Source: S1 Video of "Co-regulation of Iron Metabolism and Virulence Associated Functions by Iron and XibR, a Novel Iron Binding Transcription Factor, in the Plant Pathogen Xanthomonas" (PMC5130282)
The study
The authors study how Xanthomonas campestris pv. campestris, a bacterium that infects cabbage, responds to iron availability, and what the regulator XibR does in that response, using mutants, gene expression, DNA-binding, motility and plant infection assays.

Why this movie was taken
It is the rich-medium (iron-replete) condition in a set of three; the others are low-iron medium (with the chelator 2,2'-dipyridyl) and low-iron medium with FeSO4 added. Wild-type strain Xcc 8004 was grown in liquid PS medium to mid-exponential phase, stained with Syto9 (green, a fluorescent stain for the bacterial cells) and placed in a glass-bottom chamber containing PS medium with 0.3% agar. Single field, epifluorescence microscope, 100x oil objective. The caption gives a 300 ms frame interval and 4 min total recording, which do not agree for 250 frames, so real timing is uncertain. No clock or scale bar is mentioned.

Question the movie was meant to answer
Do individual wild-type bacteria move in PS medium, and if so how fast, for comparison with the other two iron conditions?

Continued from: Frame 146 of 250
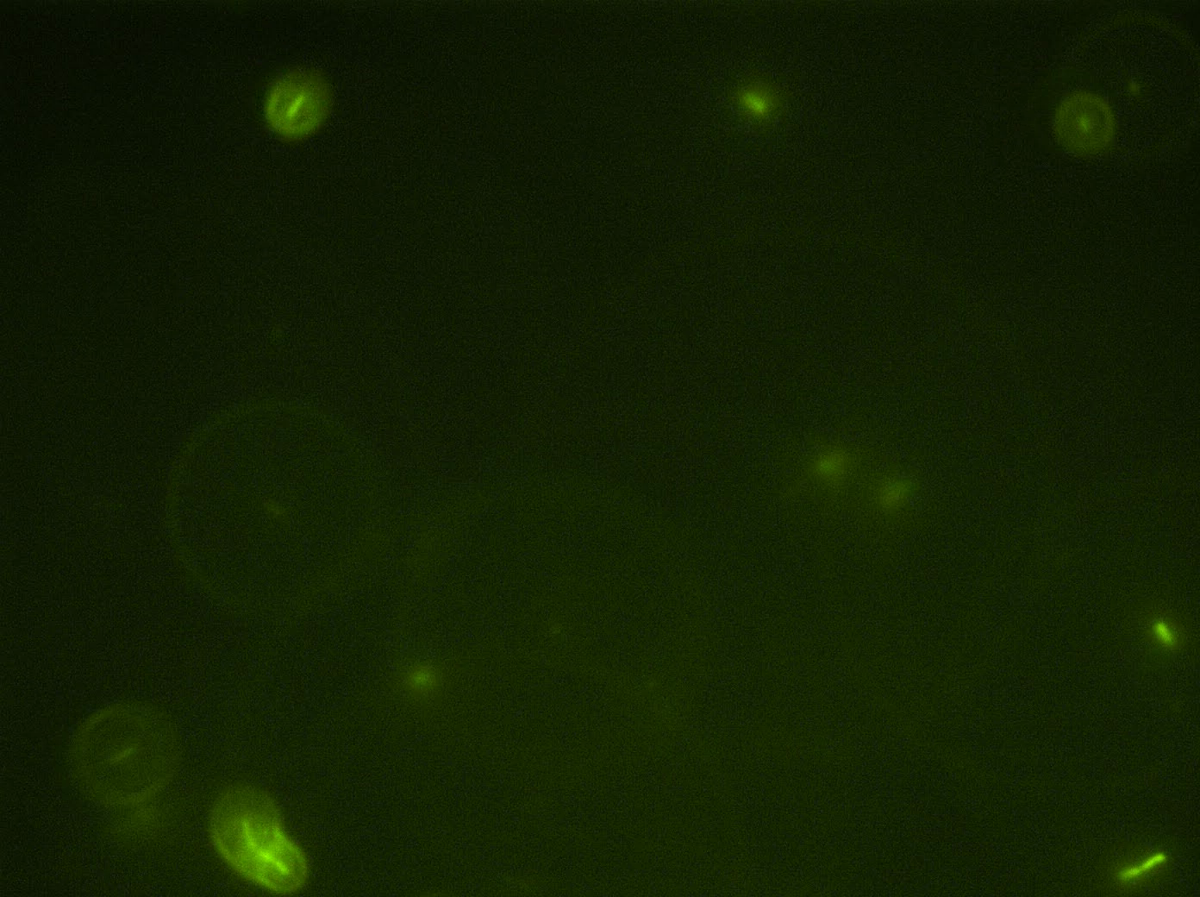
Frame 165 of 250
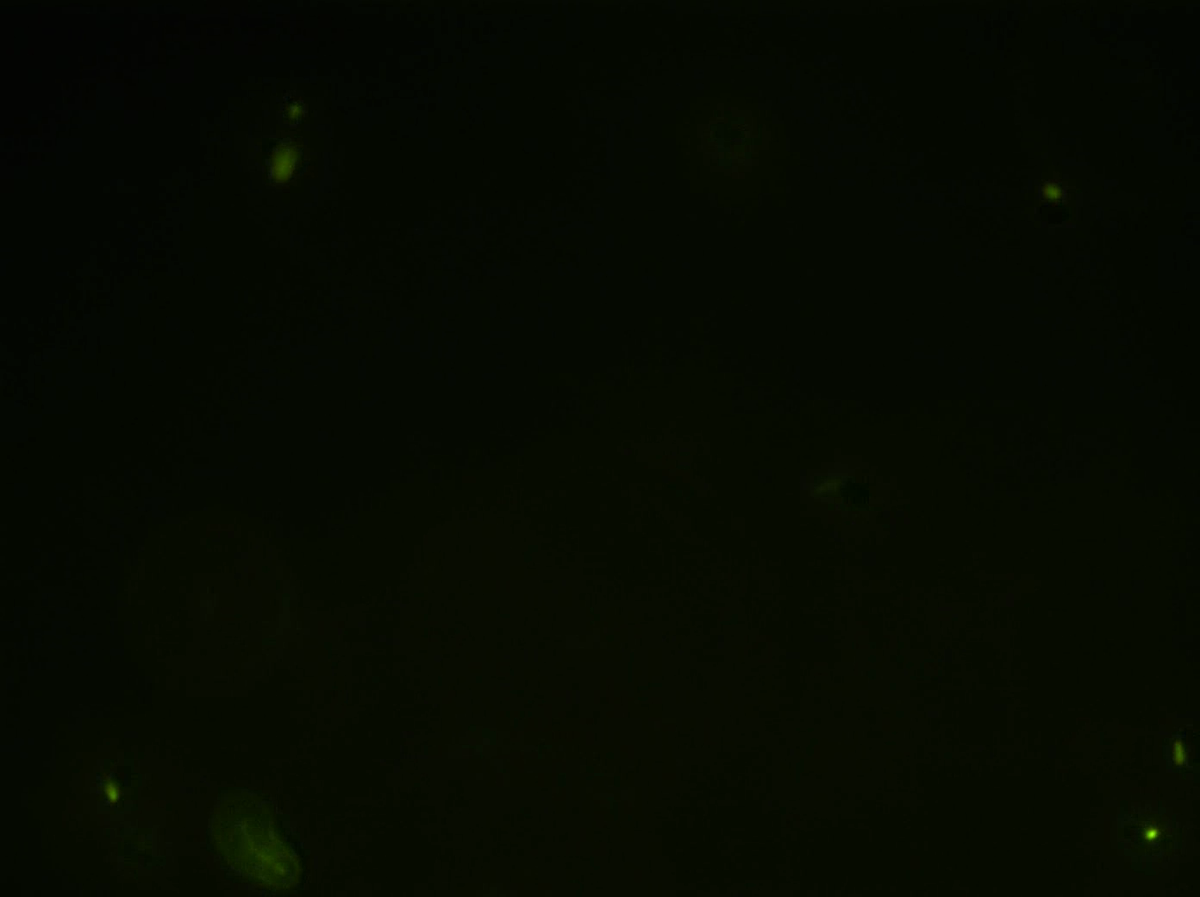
A weak flow probably now carries these cells on top of their thermal motion; over these 19 frames (about 6 or 18 s) no cell shows a clear propelled run. The upper-left, upper-right and right-edge rods all end lower by about two to four body lengths, though their axes keep turning, so they are not following their polar flagella. The fixed V-shaped body shows that the field itself has not shifted sideways. My earlier emphasis on independent wandering therefore needs a shared drift added for this interval, although the right-centre rod moves mainly left.

Many haloed cells approach focus together while some ringless blurred cells fade, suggesting a common movement in depth by flow or settling. The V's own halo also tightens slightly, so a small focus shift could contribute. The second cell beside the upper-left rod came down from the top edge, so the pair are not newly divided daughters.

The long, kinked lower-right rod turns almost in place and shortens to a spot, probably end-on; it gives no evidence of division.

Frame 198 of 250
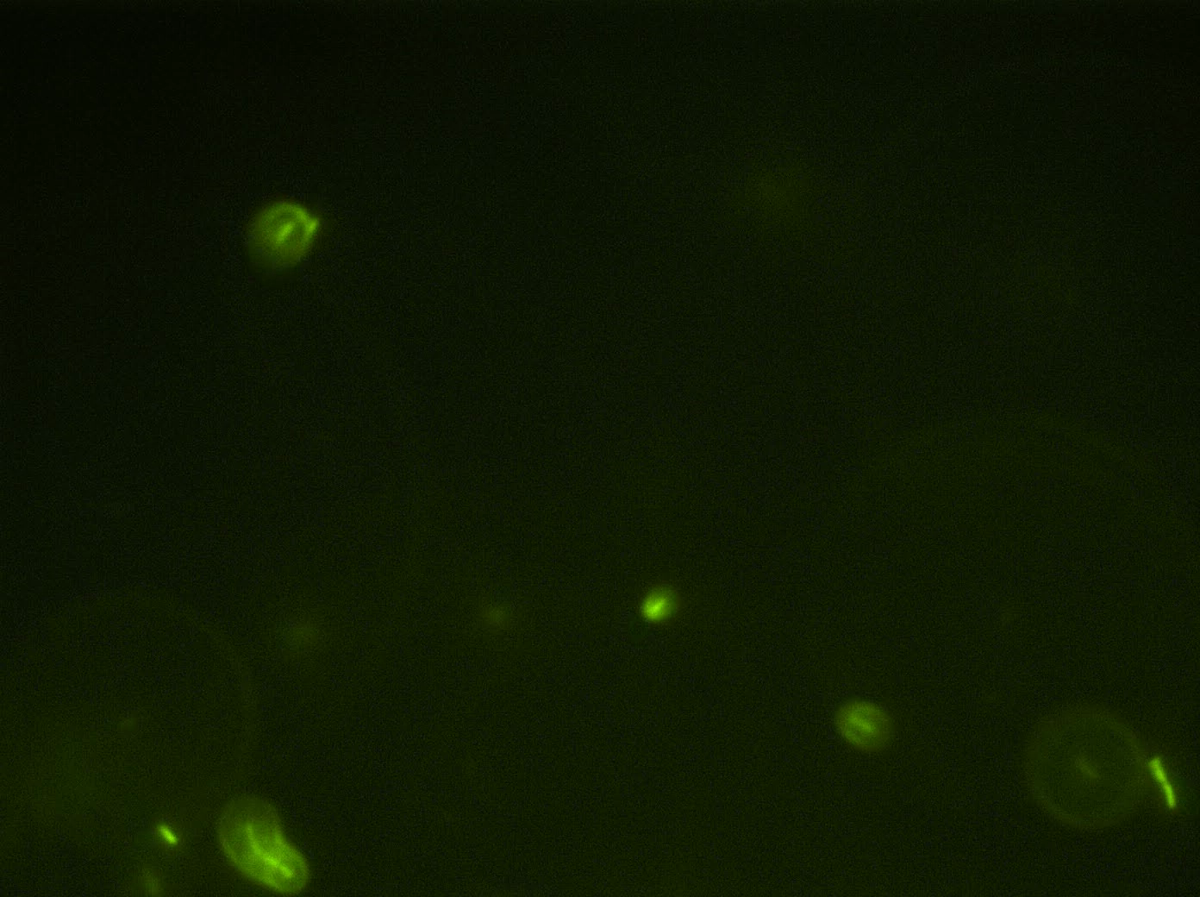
Thermal motion and uneven drift still explain what can be followed over these 33 frames (about 10 or 32 s), with no clear run. The haloed upper-left cell sinks by about two body lengths, then almost stops, while its neighbour dips and moves sideways before descending further. They now overlap in the image but focus at different depths, so this is not evidence of attachment.

The right-centre rod travels farthest, about eight body lengths left and down. Its straightest stretch covers about four body lengths in six frames, at less than one per frame, while its visible axis mostly lies across the path. A polar flagellum should not drive that, so chance diffusion with a local current is likelier. A second rod nearby comes into focus almost where it first showed as a blur, so the current, if any, is patchy. The V-shaped body barely moves.

At lower right, a blurred long rod later appears in focus as two slightly angled segments. It is probably the long, kinked cell I saw turn end-on, and it revives the case for unseparated daughters; no separation is seen. The field-wide brightening does not show Syto9 uptake.

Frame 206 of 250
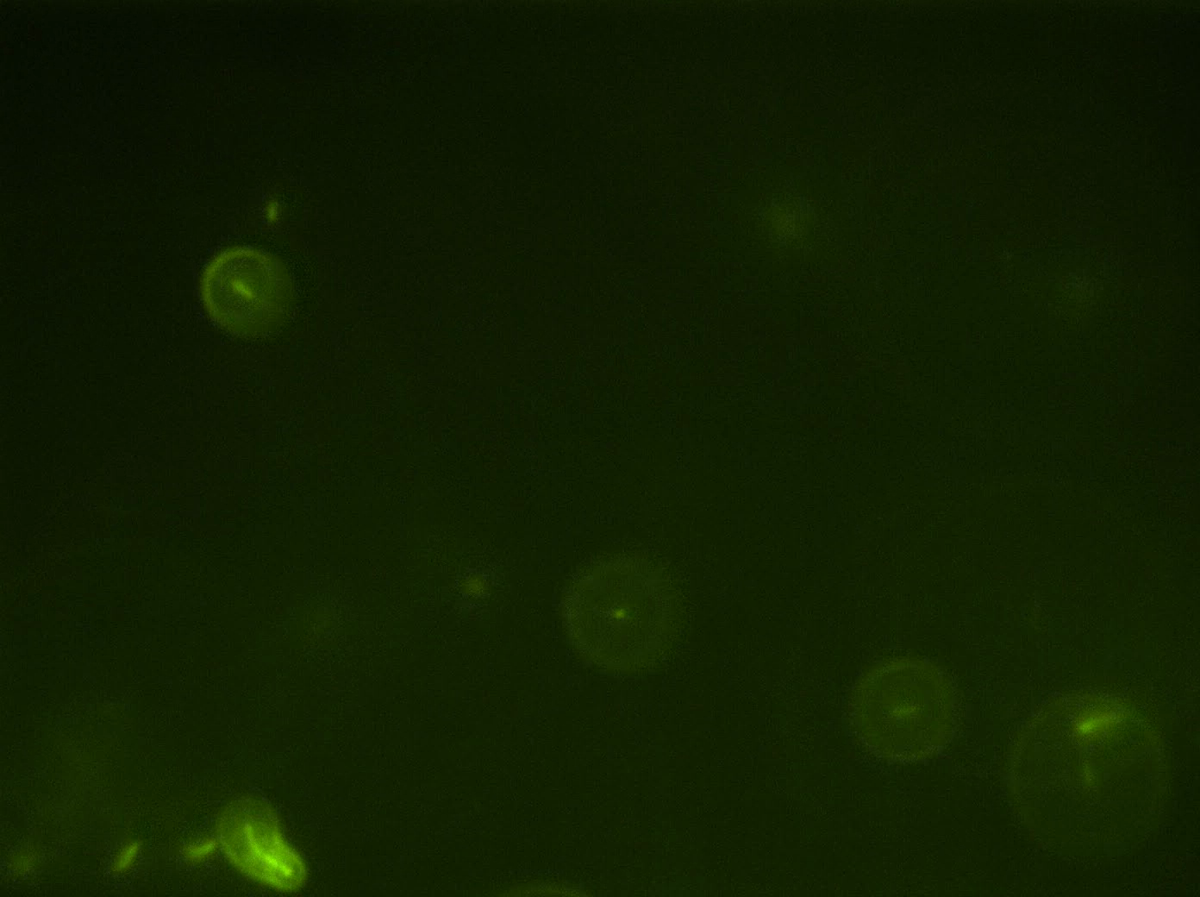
Thermal motion, probably with a shared movement in depth, still explains these cells: over eight frames (about 2.4 or 8 s) none makes a run. The two cells right of centre move only about one to two body lengths in roughly opposite directions while turning, so the long leftward and downward path of one of them has not become a sustained, directed course shared by its neighbour. The upper-left pair separate, confirming that their overlap was not attachment.

The long lower-right cell tumbles from lengthwise to end-on and back, then swings upright and finally crosswise as it blurs. Its two angled segments turn as one body, supporting unseparated daughters; the apparent kink varies with view, and they do not part.

Several haloed cells recede as their rings widen, while ringless blurs in the upper right become clearer. The V-shaped body hardly changes, so flow in depth is likelier than a focus shift. A rod now lies beside it, but has only just drifted there.

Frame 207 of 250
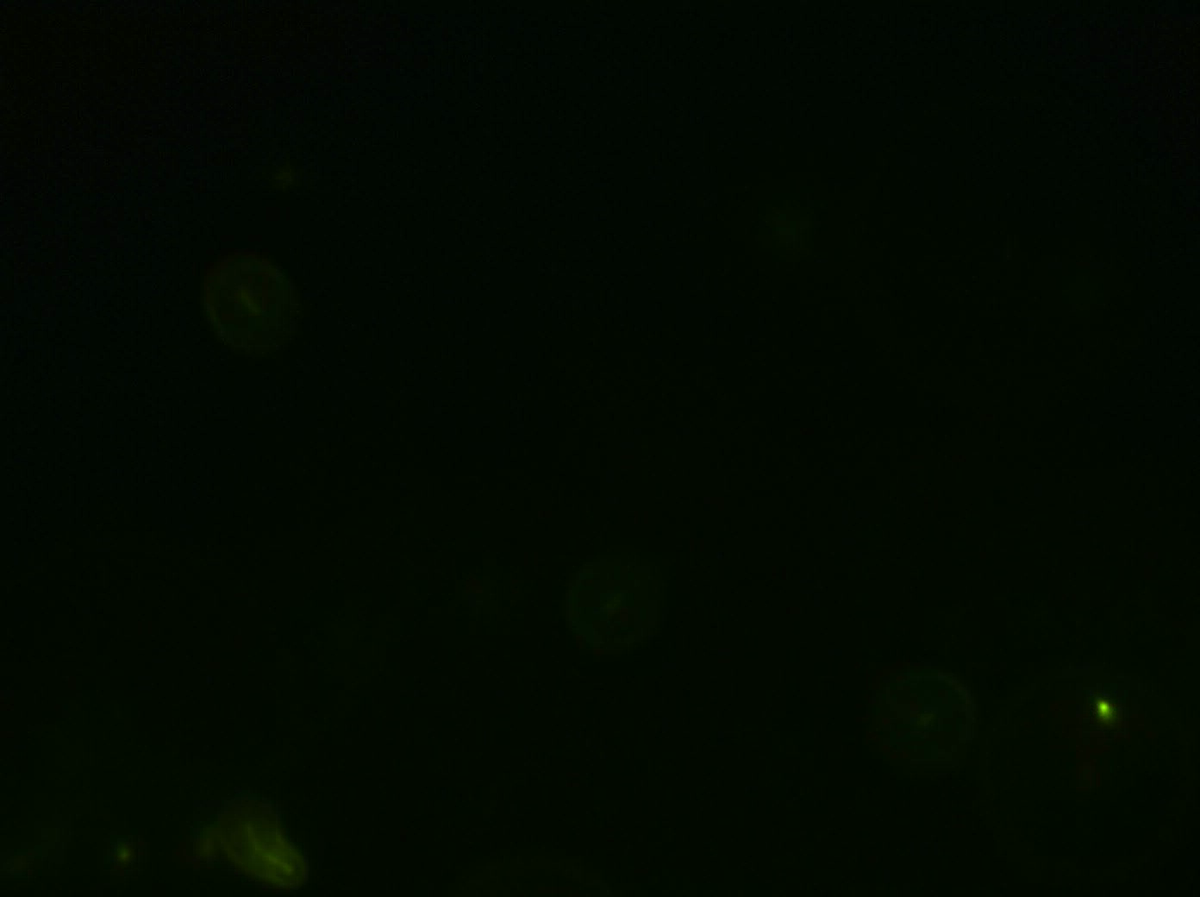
Thermal motion still explains most of these cells: in this single interval (about 0.3 or 1 s), none shows a clear run. The upper rod of the upper-left pair makes the largest step, climbing about a body length roughly along its axis as it blurs. A polar flagellum would push that way, but a rod also diffuses most easily lengthwise, so one step cannot decide. Its haloed neighbour sinks by less than half a body length while turning steeper, so no common current carries both.

The long lower-right cell tips from lengthwise to a compact spot, probably end-on, as does the short rod left of the V-shaped body. The long cell stays bright while the field dims, probably because its stained length now lies along the line of sight; the dimming elsewhere is not Syto9 loss. The mid-field cell approaches focus as its halo shrinks, while the upper-left haloed cell's ring widens slightly, weakening the shared depth movement I suggested. The V-shaped body stays put.

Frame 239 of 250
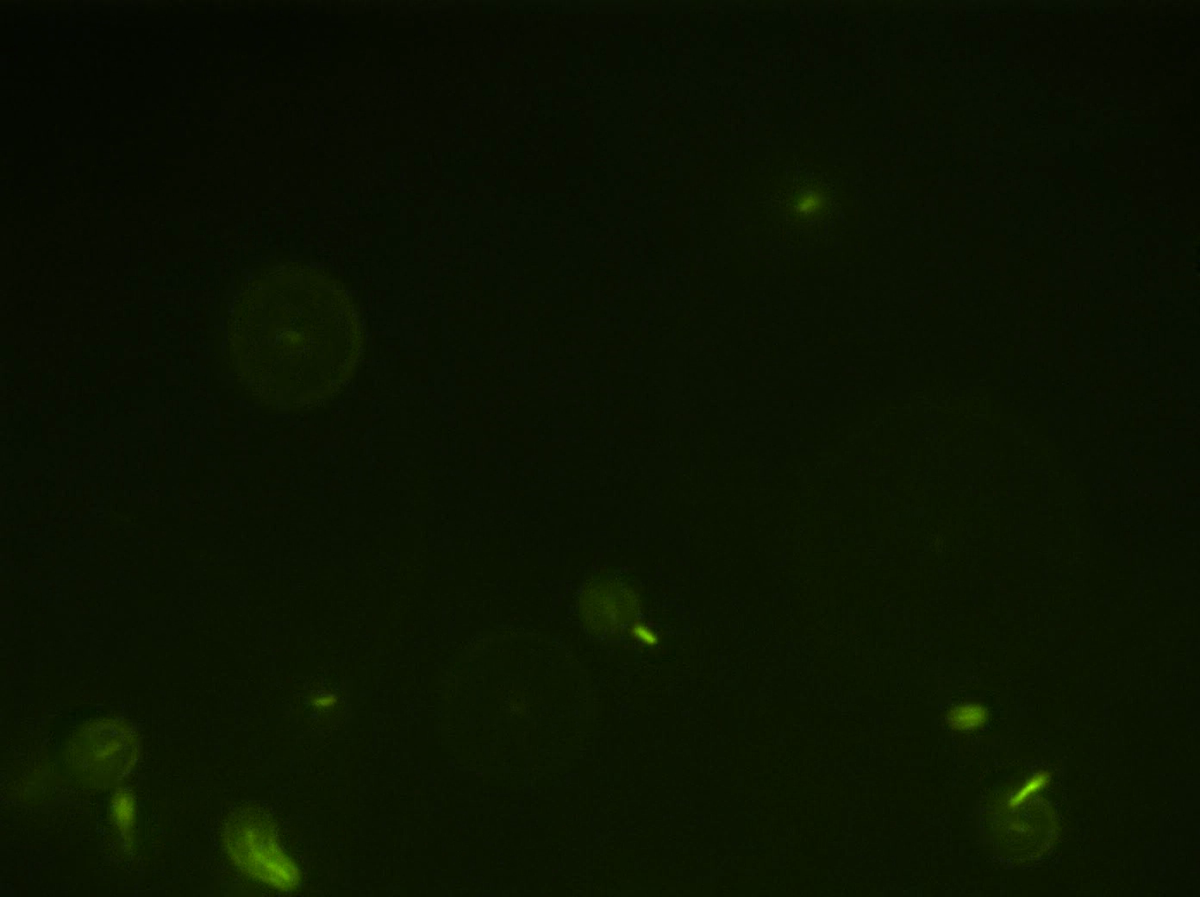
Brownian motion plus patchy drift still explains nearly all these cells over these 32 frames (about 10 or 31 s), but one possible swimmer appears. Late in the interval, for a single frame, a faint, straight streak about twice a normal rod's length appears right of the mid-field pair, with no matching cell nearby just before or after. It is as narrow as a rod in sharp focus, so ordinary blur does not explain it. A cell smeared lengthwise by darting through during the exposure fits best, though one sighting gives no speed and could be a passing thread.

The rod now beside the mid-field haloed cell descended about five body lengths as it came into focus. A lower-mid-field cell moved right a similar distance, apparently crossing the focal plane on the way. Both are slow for flagellar swimming. Meanwhile lower-left rods rise, so no uniform current carries everyone. The haloed cell beside the long lower-right cell recedes, then returns close to focus, as undirected wandering would allow.

The long cell sinks while turning; its two angled segments stay joined, favouring unseparated daughters. The V-shaped body stays fixed.

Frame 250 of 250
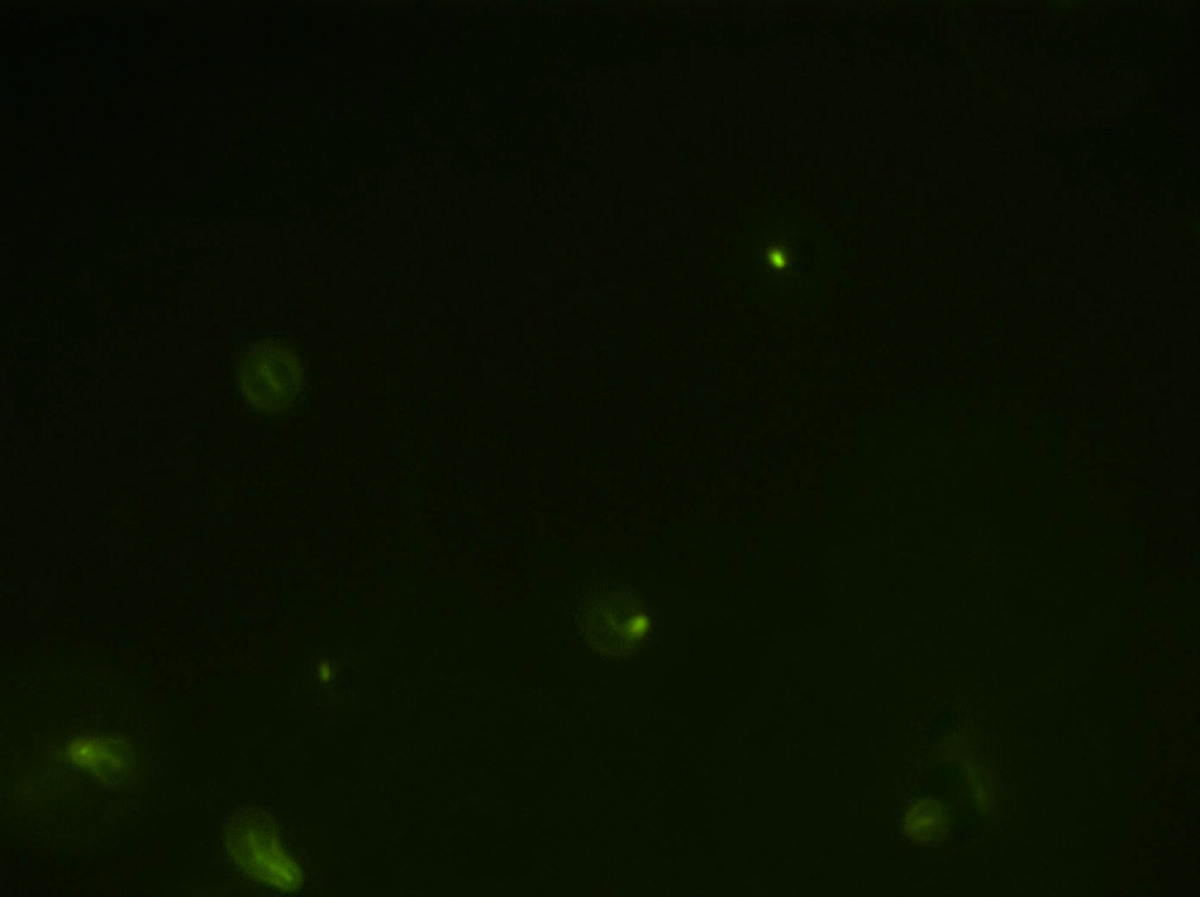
The cells end the movie as they began, carried by thermal motion and patchy drift without a clear run. Over these 11 frames (about 3 or 11 s), the upper-right rod sinks about two body lengths while turning, as a lower-left rod climbs a similar distance to overlap its haloed neighbour. The mid-field rod circles part-way round its partner, tips end-on and blurs, while the upper-left cell approaches focus.

The long lower-right cell swings from diagonal to upright, back to diagonal and round again, looking nearly straight partway, and blurs without visibly separating. The haloed cell finally beside it could be its old companion or the short rod nearby, so a jump cannot be claimed. The V-shaped body stays fixed.

Across the movie, the cells that can be followed step about half a body length per frame with no memory of direction and no preference for their own long axis. That is what passive rods do, so there is no swimming speed to measure; the lone streak leaves room for a rare, fast swimmer. The flagella of most cells are probably absent or idle; whether iron is the cause depends on the other two conditions.

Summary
A polar-flagellated Xanthomonas cell swims when ion flow turns its motor, pushing the body along its long axis. Without that thrust, water molecules still buffet a micron-scale rod, moving and turning it at random. The second behaviour dominates this movie, which lasts about 75 s or 4 min depending on the caption timing. From frame 1 to 82 (to about 24 or 79 s), the Syto9-marked rods tip, turn and change depth, mostly staying within a few body lengths. From 82 to 146 (to about 44 or 140 s), they wander further, with reversals. Between 146 and 165 (to about 49 or 158 s), several sink together, probably in a weak flow, which does not persist uniformly. From 165 to 250, diffusion and patchy drift continue. The V-shaped body turns early, then holds its place and angle, probably stuck to glass or agar, while its halo tightens until about frame 150, so it settles or focus creeps toward it. The field's brightness fluctuations do not report viability.

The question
The movie answers largely, though not completely. No convincingly swimming wild-type cell can be tracked in PS medium, so there is no swimming speed to report; the cells move, but apparently passively. Over about 1,100 matched steps, a rod typically shifts about half a body length per frame, and almost never more than one and a half. Successive steps share no direction, steps along the cell's axis are no larger than steps across it, and squared displacement grows in proportion to time, all as diffusion predicts. The most directed track, the right-centre rod between frames 175 and 181, lies mostly across that cell's axis. Uncertainties remain: a single thin streak in frame 234 could be a fast swimmer, cells leave focus, and timing is uncertain without a scale bar. This movie alone cannot show that iron suppresses swimming; that needs the other two conditions.

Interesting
First, the V-shaped body and the long, kinked cell at lower right (clearest from 198 to 206) may be daughters that finished dividing but did not separate. I am moderately confident they are joined, less so about the cause. Membrane and cell-wall dyes with longer time-lapse would show whether a septum closes and the cells part.

Second, rods turn freely within 0.3% agar without advancing, so trapping is unlikely to explain most of the stillness. In other work, wild-type 8004 was the swimming reference strain on 0.28% agar plates, where a regulator mutant's swimming was reduced by 90% (PMC7029496), so the strain can make a working flagellum. Here flagella may be absent, or present with idle motors; damage by stain or light is also possible. I am fairly sure of the free turning, not its cause. Flagellar staining or electron microscopy, tethered-cell assays and unstained phase-contrast imaging would separate these.

Third, the V-shaped body stops turning and stays put while neighbours wander, perhaps an early surface attachment. Confidence is low, because agar could hold it and its tightening halo could be settling or a focus shift. Gentle flow and adhesin mutants would test this.

